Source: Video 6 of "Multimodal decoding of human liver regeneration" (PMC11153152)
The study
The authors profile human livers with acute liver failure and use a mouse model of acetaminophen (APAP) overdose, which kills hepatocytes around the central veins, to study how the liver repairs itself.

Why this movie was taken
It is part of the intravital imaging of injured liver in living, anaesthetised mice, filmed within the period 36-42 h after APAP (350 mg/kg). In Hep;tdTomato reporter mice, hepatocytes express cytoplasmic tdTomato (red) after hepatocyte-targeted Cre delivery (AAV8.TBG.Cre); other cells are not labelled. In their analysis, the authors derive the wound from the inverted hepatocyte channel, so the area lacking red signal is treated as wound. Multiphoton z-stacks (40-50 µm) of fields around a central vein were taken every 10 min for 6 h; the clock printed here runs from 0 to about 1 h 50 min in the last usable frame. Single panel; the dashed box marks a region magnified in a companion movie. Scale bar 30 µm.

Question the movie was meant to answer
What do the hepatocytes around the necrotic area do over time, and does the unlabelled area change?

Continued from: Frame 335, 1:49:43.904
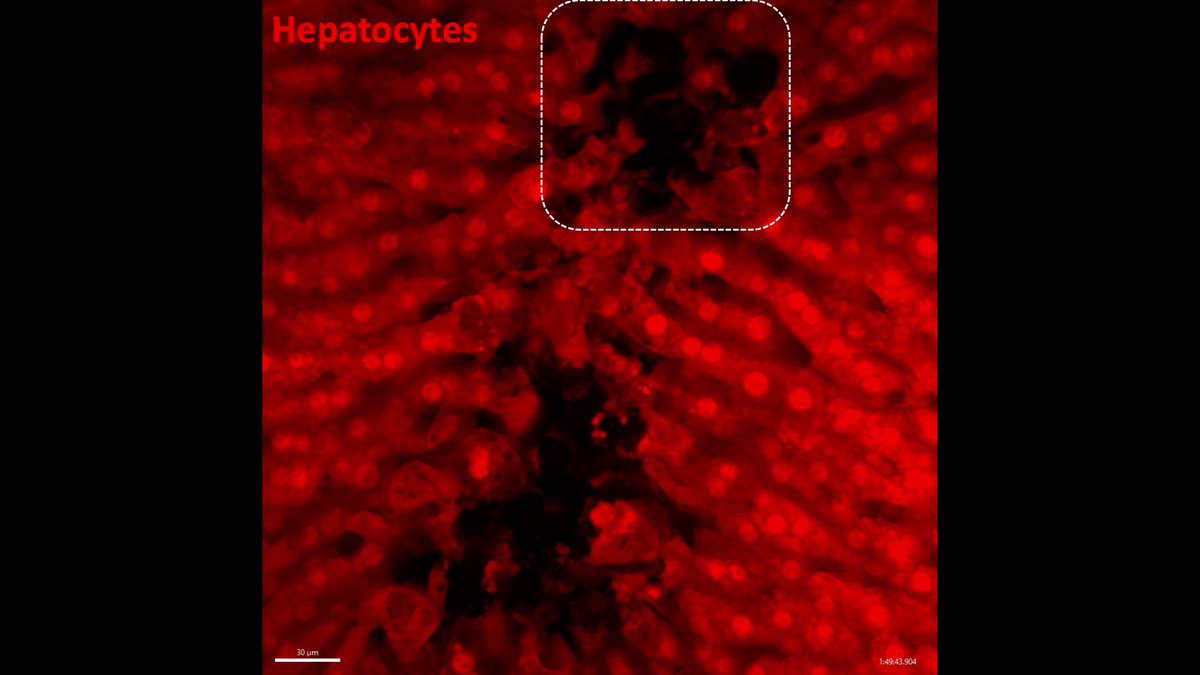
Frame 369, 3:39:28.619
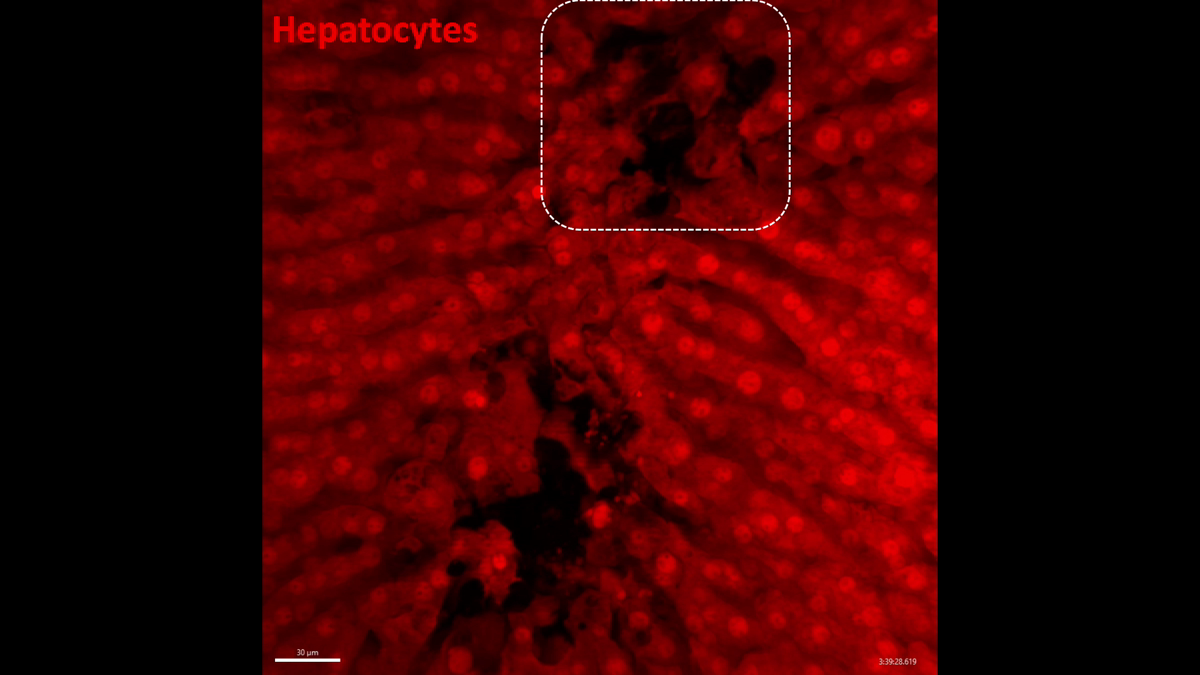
The left border of the lower gap is settled as a sheet by about 2 h 10 min, and its edge then holds; this is the fourth replay, so it tests earlier readings without adding a repeat. A faint arc of cytoplasm already roofs the core by about 1 h 50 min, becomes a strand to the opposite border around 2 h, and thickens afterwards. A cell bridging the pocket and reinforcing the contact would do that. However, the strand brightens in the same steps in which the distant upper gap fills, so depth probably contributes.

The jutting cell declines gradually. Its rear loses about a fifth of its signal, relative to intact plates, between 1 h 50 min and 2 h 30 min, while bright lobes shrink toward one wound-facing remnant. The further change by 2 h 50 min coincides with dimming of the whole field, so it should not be read as sudden collapse. Its loss and the sheet's formation overlap, and neither explains the other.

Behind the sheet, a vacuolated hepatocyte has dark, foamy spaces that change shape from one time point to the next. They could be vacuoles in an injured cell or different levels of it; no steady worsening is evident.

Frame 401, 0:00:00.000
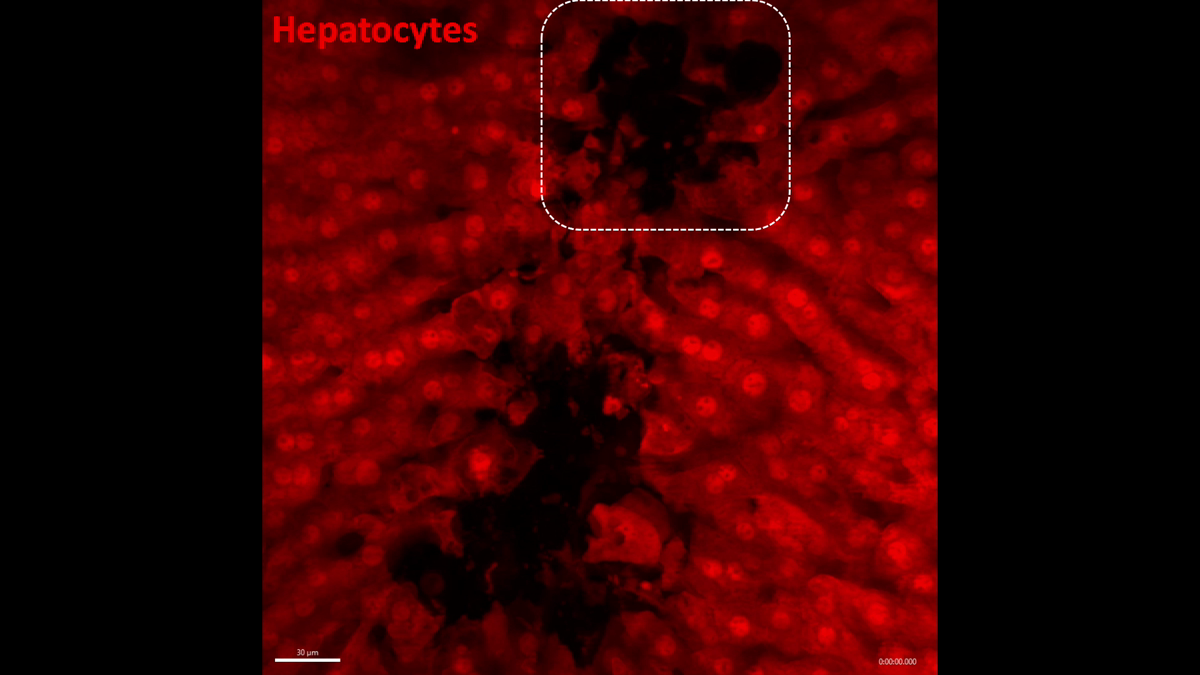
A hepatocyte in a plate well away from the wound dies or empties while the border hepatocytes consolidate. Its ragged, brightly rimmed cytoplasm is fading at 3 h 40 min, and ten minutes later its signal is less than half that of its neighbours across a space of about 550 µm², the size of one hepatocyte. The outline remains sharp and nearby nuclei stay put, so the loss belongs to that cell. A strip of labelled cytoplasm then appears inside, and the signal recovers partly, but the space is still visible at 5 h 09 min. Late necrosis with sudden leakage fits best; what fills it afterwards, debris or a neighbour, is unclear. The clock's return to zero is another replay, so the wound has not reopened.

The left-hand sheet and its bridge hold their edges, and the cores of both gaps stay open. Two nuclei are visible in the bridge by 4 h 10 min. In the small upper pocket, labelled cytoplasm divides the space by about 4 h 20 min, while bright particles change shape and place at each time point. That fits spreading beside debris being moved about, perhaps by unlabelled phagocytes, though new nuclei and outlines nearby mean a deeper layer may contribute.

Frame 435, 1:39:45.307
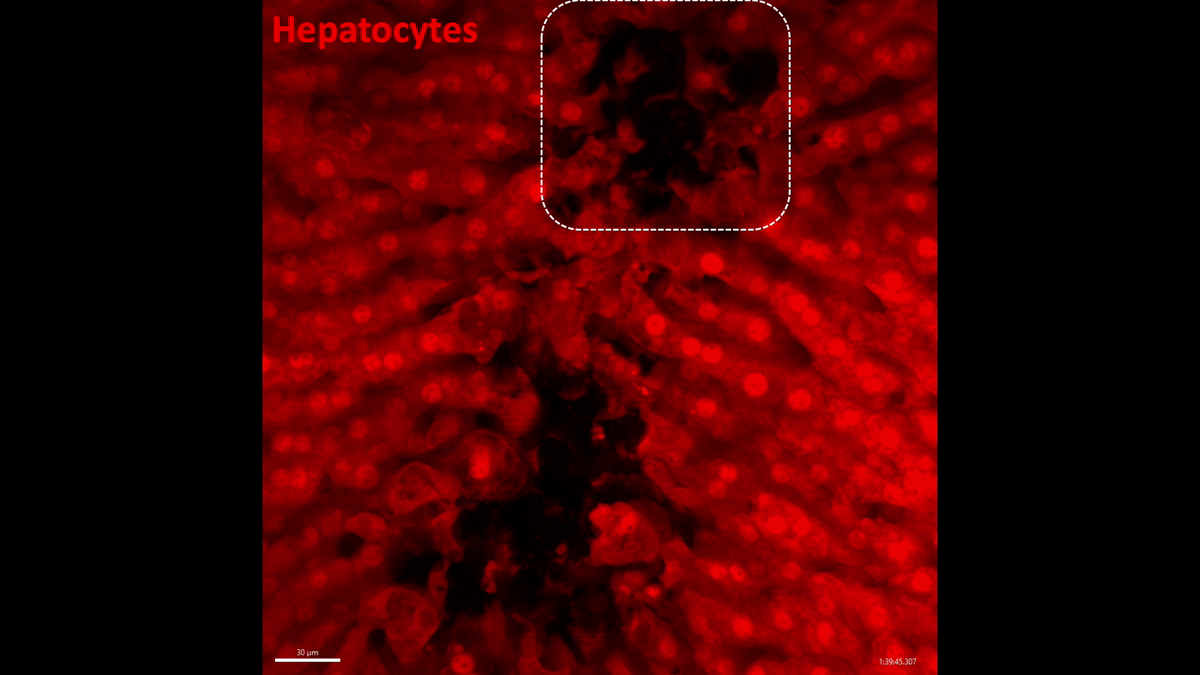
Labelled edges around the wound firm up and enlarge over the same period, mainly after about 1 h 10 min; this is a fifth replay, so it refines the order without adding a repeat. The left-hand bulge grows steadily, the bridge's frayed lower edge becomes a blunt tongue without advancing more than about 3 µm, and the upper gap's lower neck narrows. That neck only regains roughly its starting width after widening over the first 50 min. These edges dim together near 20 min and brighten together later, so a shared change of depth is at least as likely as cells responding separately to their own neighbours. The bulge's continuing growth is the best sign of local spreading.

The bridge does not simply seal. While some of its upper clefts narrow, a dark cleft beside the tongue stays open and becomes sharper by about 1 h 30 min. It runs along the adjoining hepatocyte plate, as sinusoids elsewhere do, so it is probably a sinusoid coming into better focus.

The jutting cell becomes lobed gradually from about 1 h 10 min as its rear dims, which could be blebbing or another level of the cell. The opposite remnant, broken into granules by 50 min, is better evidence of breakdown.

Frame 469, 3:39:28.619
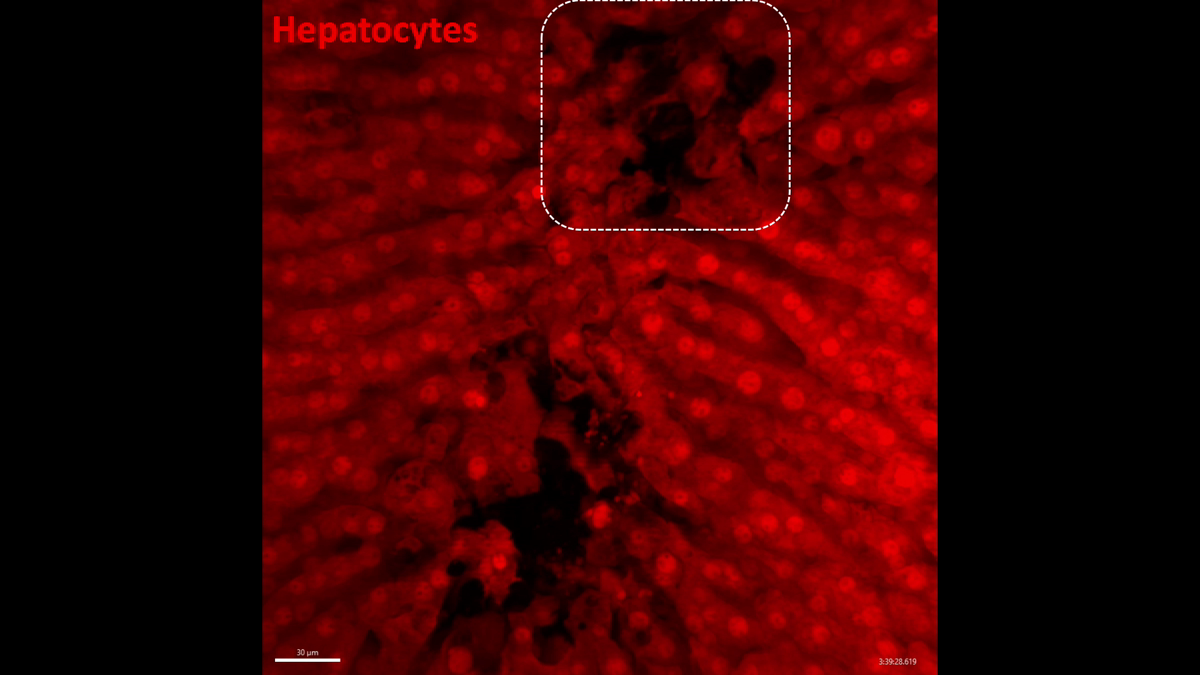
The left-hand border hepatocytes join into a sheet by about 2 h and then mostly hold; this is still the fifth replay, so it refines earlier readings without adding a repeat. The sheet's edge keeps its outline between 2 h 20 min and 2 h 50 min, when surrounding cells change appearance, so it probably extends some way in depth rather than being a thin flap.

The sheet is more than one cell. A ringed nucleus becomes distinct close to its wound-facing edge by 2 h 50 min and a second beside it by about 3 h 20 min, while the large bright nucleus farther back has been there throughout. The bulge and the bright-nucleus cell may therefore be separate hepatocytes pressed together over others, with nuclei revealed by focal drift; no division is visible.

The opposite remnant, already loosened, stays partly clumped until 3 h, is a small ringed body near 3 h 20 min, and scatters into granules by 3 h 30 min. Until about 2 h 40 min its bright material curves around a dark space about 10 µm across, where an unlabelled phagocyte could sit. Its surrounding pocket persists, favouring real breakdown.

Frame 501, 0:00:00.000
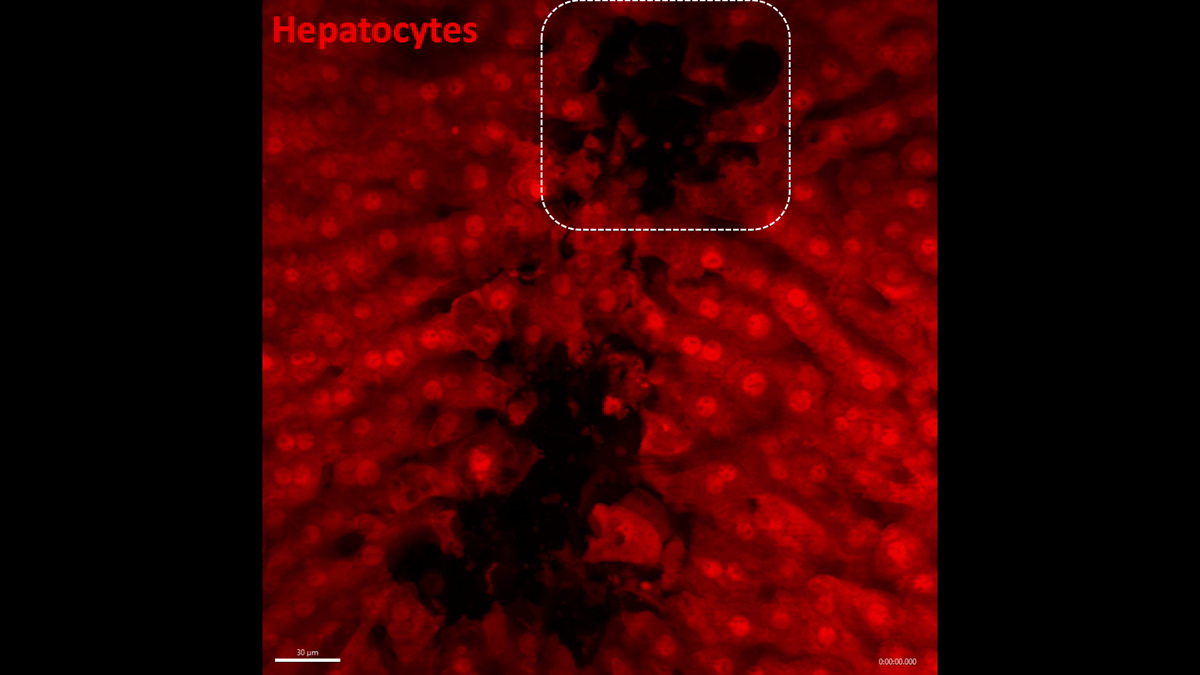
Border hepatocytes largely hold the partly closed wound, adding their last visible filling by about 4 h 30 min, while damaged material keeps breaking down. The return to zero is another restart, so the wound has not reopened and nothing here is an independent repeat. The left-hand sheet's edge and the lower gap's core change little.

The right-hand remnant gives the clearest event at the wound edge: it elongates by 4 h 29 min, then splits into a cluster of granules by 4 h 49 min. Neighbouring nuclei and the gap's outline stay much the same across that step, so fragmentation is more likely than a focal shift. An unlabelled phagocyte may be pulling it apart, or a dying cell may be falling apart on its own.

The ragged hepatocyte has rounded lobes on its upper edge by 4 h 20 min, while spikes remain on its lower, wound-facing side. Its nucleus stays within about 2 µm, so it is not clearly advancing; different parts of its edge probably behave differently, and its fate is still unclear.

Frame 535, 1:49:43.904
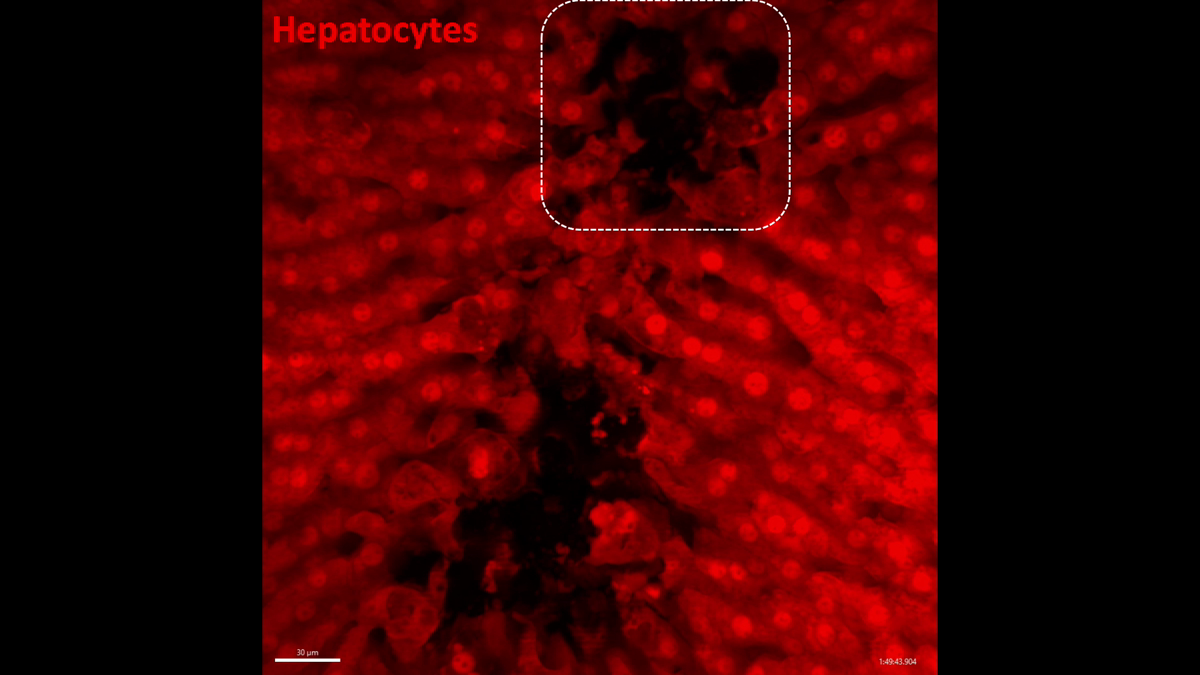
Border hepatocytes reshape themselves and close small clefts while debris breaks down beside them; this is a sixth replay, so it tests earlier readings without adding a repeat. Two dark clefts at the top of the bridge narrow between about 1 h 10 min and 1 h 40 min as labelled cytoplasm enters, while flanking nuclei hold their places. Filling around fixed nuclei favours spreading, though focal drift may add to it.

The opposite remnant is compact until about 30 min, is breaking up by 50 min, and its granules then lie along the rim of a small dark space. An unlabelled phagocyte could be sitting there, but fragments left at the edge of a cavity would look the same.

In the upper gap, the smooth round space loses only about a tenth of its area by 1 h 50 min, as its outline begins to turn irregular and nuclei across the field change texture. That is too little to count as closure, and the space may be necrotic tissue or a vessel lumen. The lower-left bulge, growing steadily from about 1 h, is the stronger sign that hepatocytes enter the wound without visible division.

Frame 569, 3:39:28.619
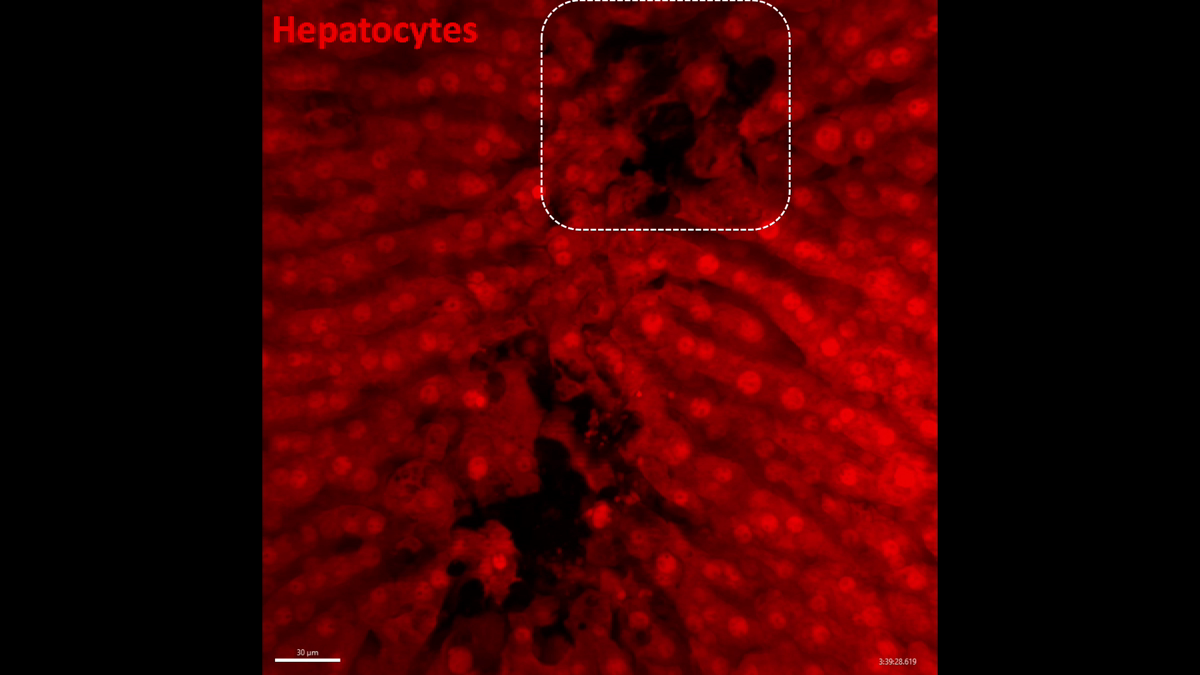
Border hepatocytes on the left of the lower gap join into one sheet by about 2 h, within ten to twenty minutes, then hold the line; this is still the sixth replay, so it adds detail but no new repeat. By then a thin strand already crosses to the opposite border. A pinhole without label stays in the sheet from about 2 h until at least 3 h 10 min. It could be a vacuole or an unsealed gap between two cells, and its stability fits a settled sheet.

The distant upper gap fills in the same step, so part of this rapid joining is probably a change of depth. Cells that were already in contact above or below the earlier plane would seem to meet suddenly.

A side space at the lower left follows a different course. It narrows to about three fifths by 2 h 10 min, stays there until about 3 h, and drops by nearly half in one step at about 3 h 20 min, when both main gaps also shrink. Closure therefore seems to reach beyond the main cavity, although the abrupt step probably includes a focal shift. Beside it, the ragged hepatocyte broadens and joins the left border while the sheet's edge stalls.

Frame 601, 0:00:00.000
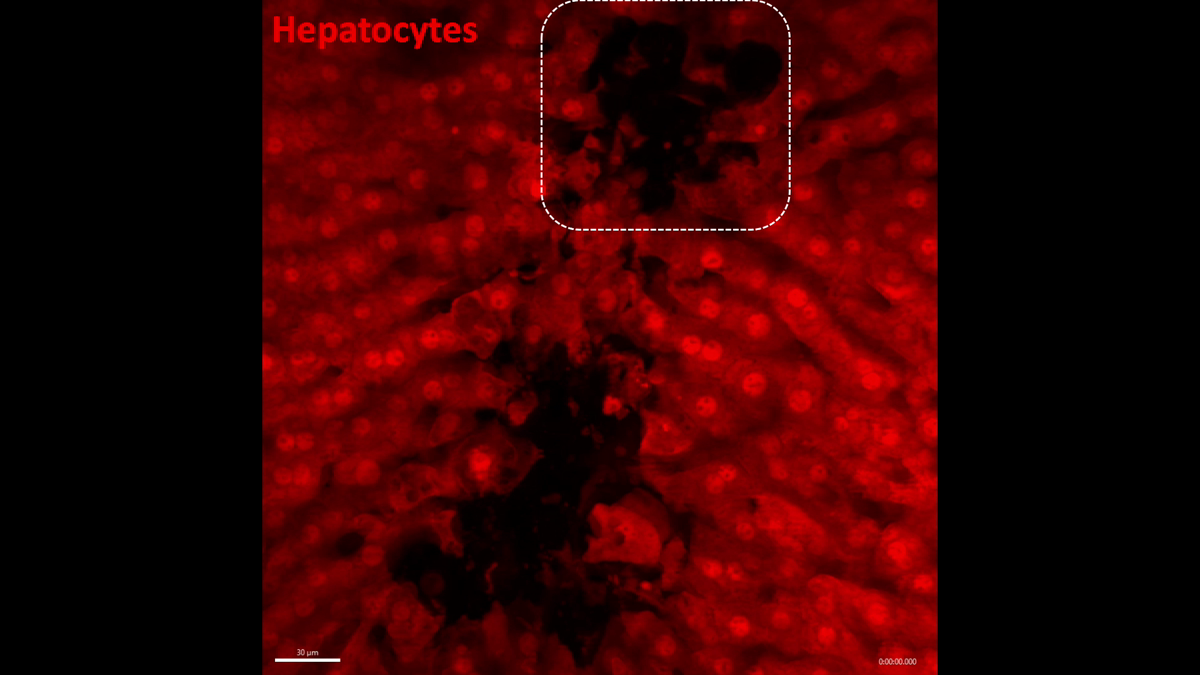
Border hepatocytes largely hold the partly closed wound, filling only a little more after 4 h 30 min, while debris breakdown continues around them. The clock then returns to zero, so the open wound is the sixth replay ending, not a reversal. The left-hand sheet's edge barely moves, the lower gap's core stays open, and no division is visible.

The debris probably has more than one source. A few granules already lie on the lower gap's floor at 3 h 40 min, and more are there by 4 h 29 min, while the right-hand remnant is still one elongated body. It splits only by 4 h 49 min, so it cannot have supplied those earlier granules. Its bright material then halves in area by 5 h 09 min and regathers into a smaller cluster about 5 µm away. Uptake and transport by unlabelled phagocytes would fit, as would simple dispersal. The floor granules do not thin out, so clearance lags behind breakdown there.

A dim oval space at the sheet's upper margin narrows by 4 h 20 min, but new nuclei appear nearby, so it is not good evidence of closure.

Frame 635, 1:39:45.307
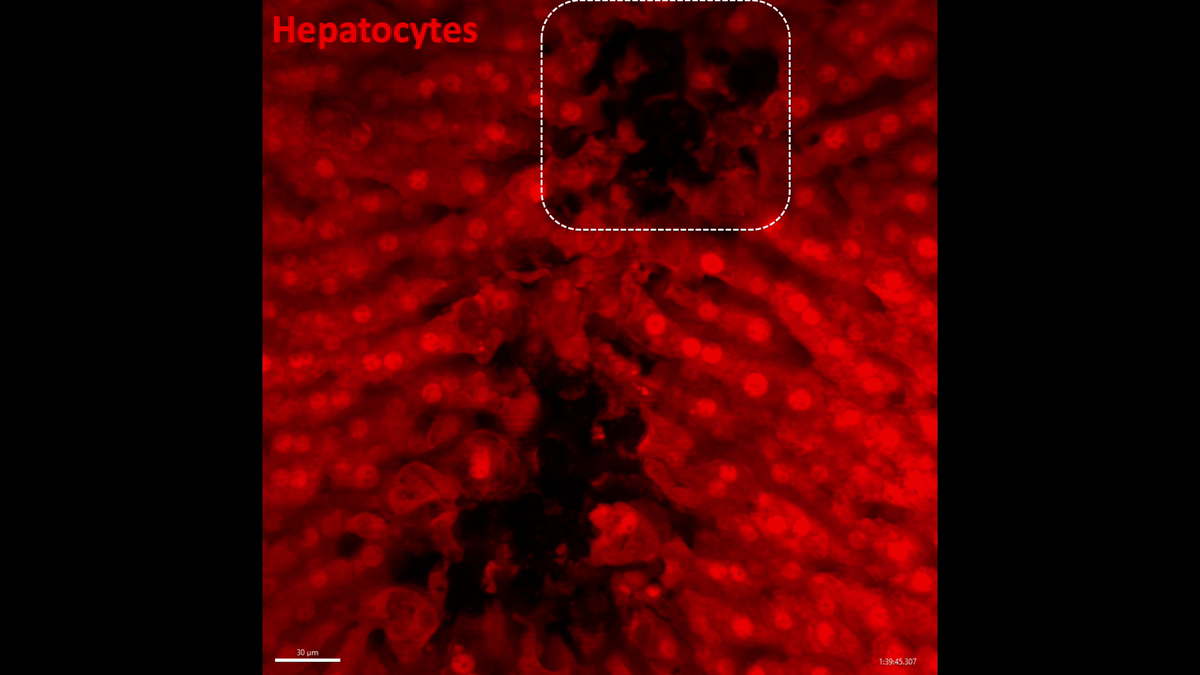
Border hepatocytes fill the lower gap unevenly, the left side growing while the right side barely moves; this is a seventh replay, so it refines the pattern without adding a repeat. The left-hand bulge enlarges, most clearly from about 1 h, yet opposite it the right border keeps its position, and a dark pocket remains where the remnant breaks up. Debris or unseen cells may obstruct that side, or its hepatocytes may be too injured to spread.

Just below the bridge, a ragged labelled patch becomes a more continuous band running to the right border by 1 h 30 min, with a cleft still separating it from the tongue. Flanking nuclei stay put, which fits local spreading, although granules in the band mean some of it may be damaged cytoplasm.

The lower-left side space changes little: it is about a seventh smaller by 1 h 30 min, most of that within the first 40 min. Newly distinct cell outlines beside it suggest that focal drift contributes.

